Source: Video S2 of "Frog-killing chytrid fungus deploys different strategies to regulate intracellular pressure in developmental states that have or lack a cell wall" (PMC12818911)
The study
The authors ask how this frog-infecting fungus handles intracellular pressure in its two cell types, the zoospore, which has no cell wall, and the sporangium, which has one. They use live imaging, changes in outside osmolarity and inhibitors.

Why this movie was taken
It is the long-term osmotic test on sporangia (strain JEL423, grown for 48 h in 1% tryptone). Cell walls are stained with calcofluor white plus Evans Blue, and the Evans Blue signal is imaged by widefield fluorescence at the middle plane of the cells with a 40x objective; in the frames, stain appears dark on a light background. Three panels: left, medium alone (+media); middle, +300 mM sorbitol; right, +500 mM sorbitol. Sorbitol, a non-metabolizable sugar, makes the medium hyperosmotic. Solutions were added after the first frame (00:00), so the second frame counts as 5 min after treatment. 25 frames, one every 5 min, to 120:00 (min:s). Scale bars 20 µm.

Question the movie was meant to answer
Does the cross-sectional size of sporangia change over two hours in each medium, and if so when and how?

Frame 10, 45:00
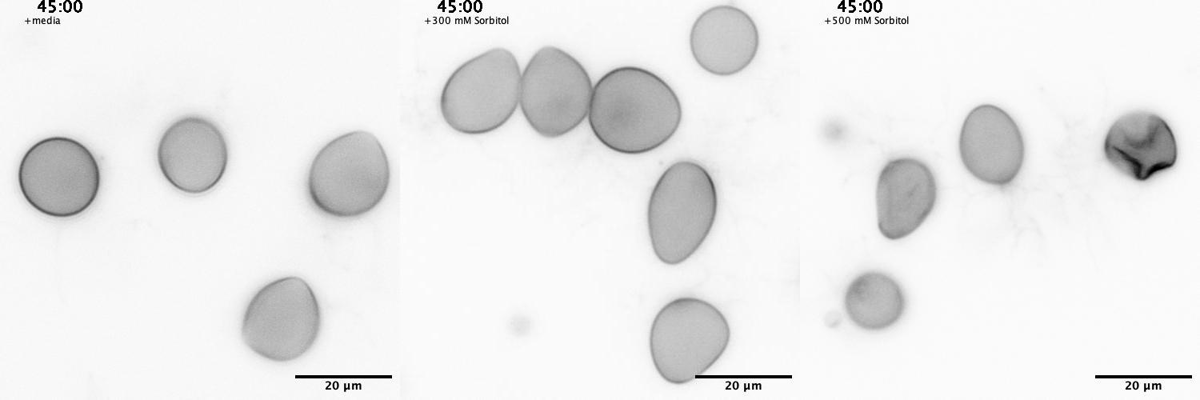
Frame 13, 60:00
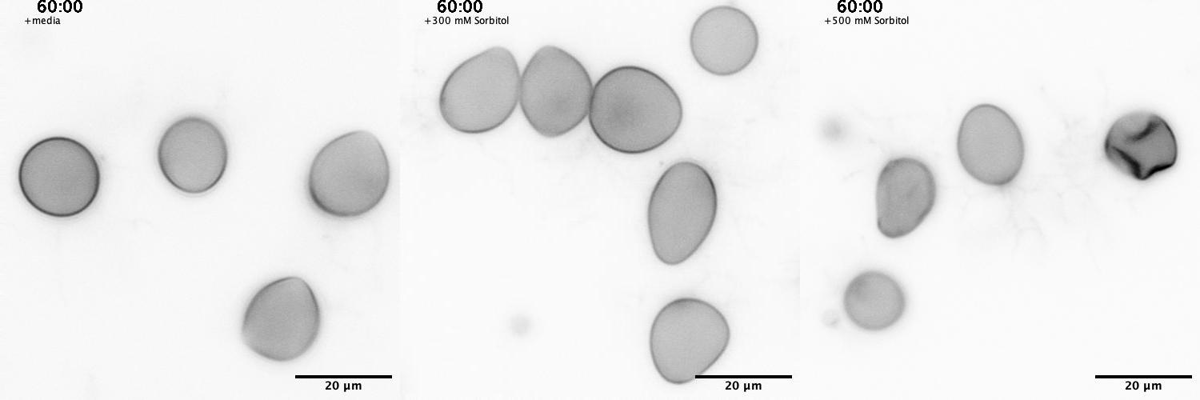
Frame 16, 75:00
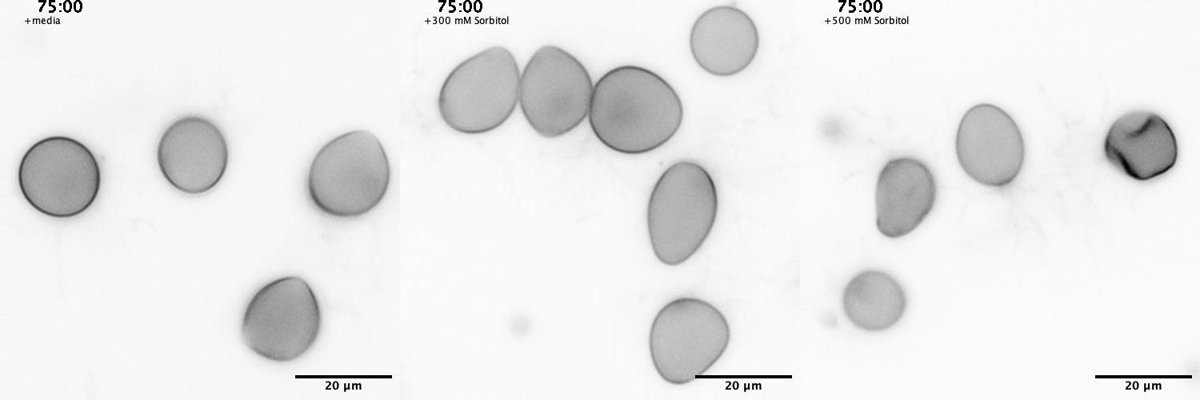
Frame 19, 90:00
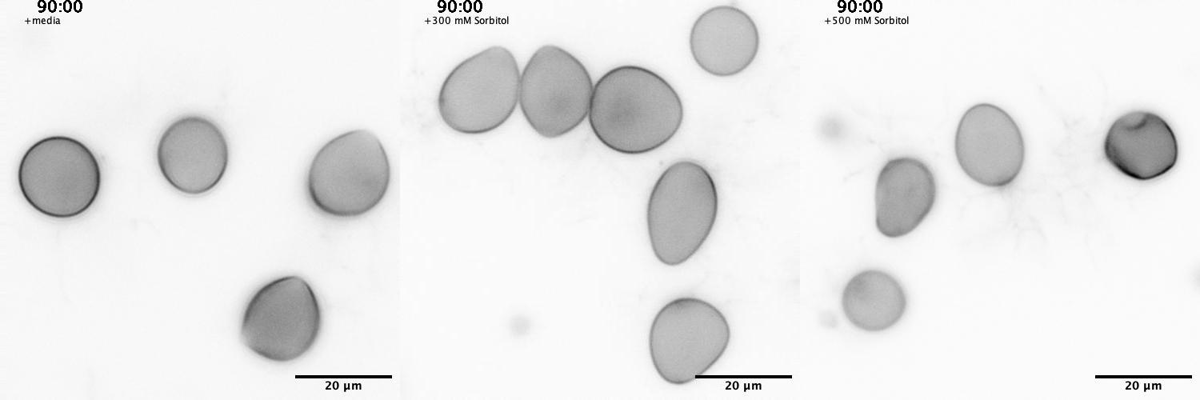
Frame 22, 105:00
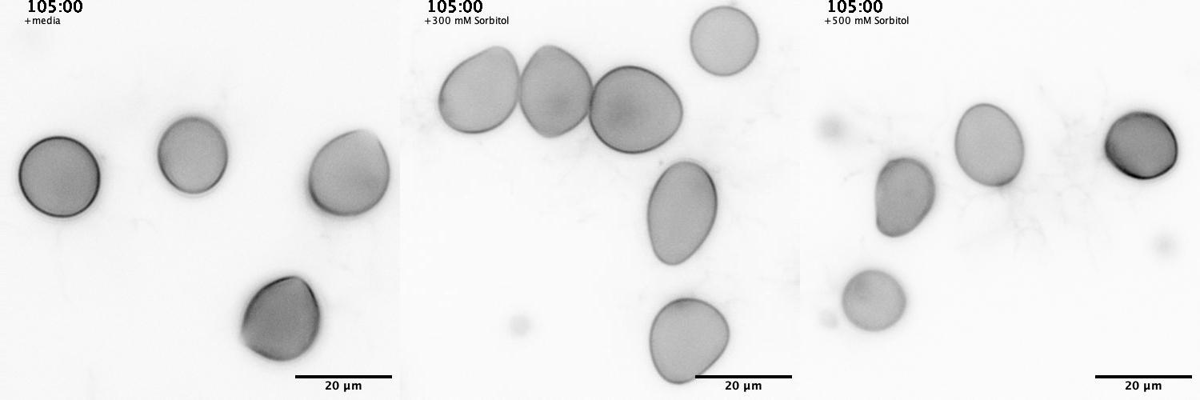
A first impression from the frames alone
Pale, weakly stained wall caps become distinct and one sharpens into a point during normal growth. Seen: in the first frames the lowest control has a fairly rounded side corner with a nearly continuous faint rim. From about 45:00 that corner looks more pointed and its rim fades into a gap, while the adjoining wall darkens on both sides up to a sharp border. The apex shows a smaller pale gap, and the tapered neighbour's tip is also pale late on. Known: chytrid sporangia release zoospores through discharge papillae, where the wall is locally modified. Inference: these may be papillae maturing, with wall that binds less dye or is replaced by a plug, which would be a local weak point in a turgid wall. A tip tilted out of the focal plane could also look pale, and contrast rises as the surrounding wall darkens.

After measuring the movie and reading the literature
Pale wall tips appear on an untreated sporangium
On one of four untreated frog-chytrid sporangia, two small corners of the wall took up less dye than the rest over two hours and came to look like pale gaps; they may be the exit papillae already known in this fungus, but no spore release was filmed and a tilt of the tips out of focus is not excluded.

A chytrid sporangium is a walled sac that ends its life by releasing zoospores through discharge papillae. The first reader saw pale caps become distinct on an untreated sporangium and suggested maturing papillae. Three tests would decide that: seeing spores leave there, a z-stack, and a membrane or plug marker. None exists for this movie, so the cause stays open.

The change itself is there, in 1 of 4 control cells. Around the lowest cell, two separate stretches of rim fall to about 0.73 of their starting darkness relative to mid-cell by 65-85 min, one at each corner, while the wall between them stays at 0.93-1.04. The tips do not lose dye; they gain 2.4-2.8-fold where the flanks gain about 3.0-3.3-fold. The fall begins in the first few frames and partly reverses by the end. The apex becomes more pointed; the side tip only does so clearly at one contour level, and neither projects measurably. The tapered neighbour, said to pale late, is pale from frame 1 and barely changes.

Several measurements count against a biological reading. Both round controls, without any tip, have a stretch that falls by 15%, and the lowest cell's lower wall falls by 19%. The side tip's edge blurs from 4.8 to 7.9 px as it pales and then sharpens a little, as a tilting tip in a single widefield plane would do. With a nearby reference one flank also falls, noisily. In Video S1 the only tapered control cell, stained with calcofluor alone, has its brightest wall at the tip. In its favour, the two dips are about twice as deep as in the round controls, the apex blurs only about 1 px, and the cell grew least (103% against 107%) while staining up most, as a sporangium near maturity might. That last link is inferred.

The source prints these cells in Figure S1B without comment and discusses only size. Papillae in Bd are established, a plugged opening in the wall is known in another chytrid, and more than one papilla per sporangium is usual in the order. What is left as new is a two-hour dye course at two candidate sites of a single cell; I found none like it, in a limited search of openly readable papers.

I put immature papillae at 45% and optical geometry at 40%. The observation deserves a follow-up of marked cells to release, but not more weight than one cell can carry.

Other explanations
1. Optical geometry, about 40%. A tip sloping out of a single widefield plane gives a weak rim. FOR: blur at the side tip rises as the ratio falls and eases as it recovers; smaller local falls of 15% in both round controls, which have no papilla, show that the method yields such changes by itself; T's pale tip is steady. AGAINST: both dips are deeper than those; the apex blurs only about 1 px; the wall between the tips is flat; tips also gain less dye in absolute terms.
2. Uneven dye access or wall age, about 10%. FOR: every control brightens. AGAINST: a growing tip should go with growth, and L grows least. Not separable from papillae here.
3. Rhizoid base or old contact site, about 5%. No rhizoid seen at either tip, but rhizoids barely stain.
Unlikely: bleaching (all signals rise), saturation, whole-field drift or focus change (flanks steady).

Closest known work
Nearest: PMC3401113 (opened, passages): Bd zoospores leave through discharge papillae. Same species and structure; no wall-stain time course in the passages. PMC8887899 (opened, passages): in Rhizoclosmatium globosum the discharge pore is an aperture in the wall, obstructed by a fibrillar plug, by volume electron microscopy; other species, fixed stage. PMC7213984 (opened, passages): Spizellomyces develops discharge papillae while zoospores form. PMC11210171 (opened, passages): one, two or more discharge papillae per sporangium in Rhizophydiales, so two sites on a cell is ordinary. PMC9849195 and PMC11856035 (opened, passages): calcofluor on chytrids, nothing on wall gaps found. PMC12132441 (opened, passages): the preprint, nothing on it. Longcore 1999 and Berger 2005 are recalled, not read. Left as new: only the two-hour dye course at two candidate sites in one living cell.

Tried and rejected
Whole-field focus drift, bleaching, saturation. A protruding papilla: edge moved only about 0.15 um. Late paling of the tapered neighbour: already pale at frame 1. Pale tips only in plain medium: the left 300 mM cell has a pale sector, 0.87 to 0.76, stable from frame 4. Its second site (300 deg) fell 1.19 to 1.01 and the middle 300 mM cell's lower end 1.12 to 0.90-0.96, mostly by frame 4, across the shrink-recover step, so not used as repeats. Segmentation of touching cells failed in a check, a check crashed, the Video S1 part of a check failed on edge finding and was replaced by; the printout of a check was cut before the second round control, for which a check is used. Fixed-threshold area inflates with brightening (L 133-140%, against 103% by half-level edge), so the half-level edge was used for growth.

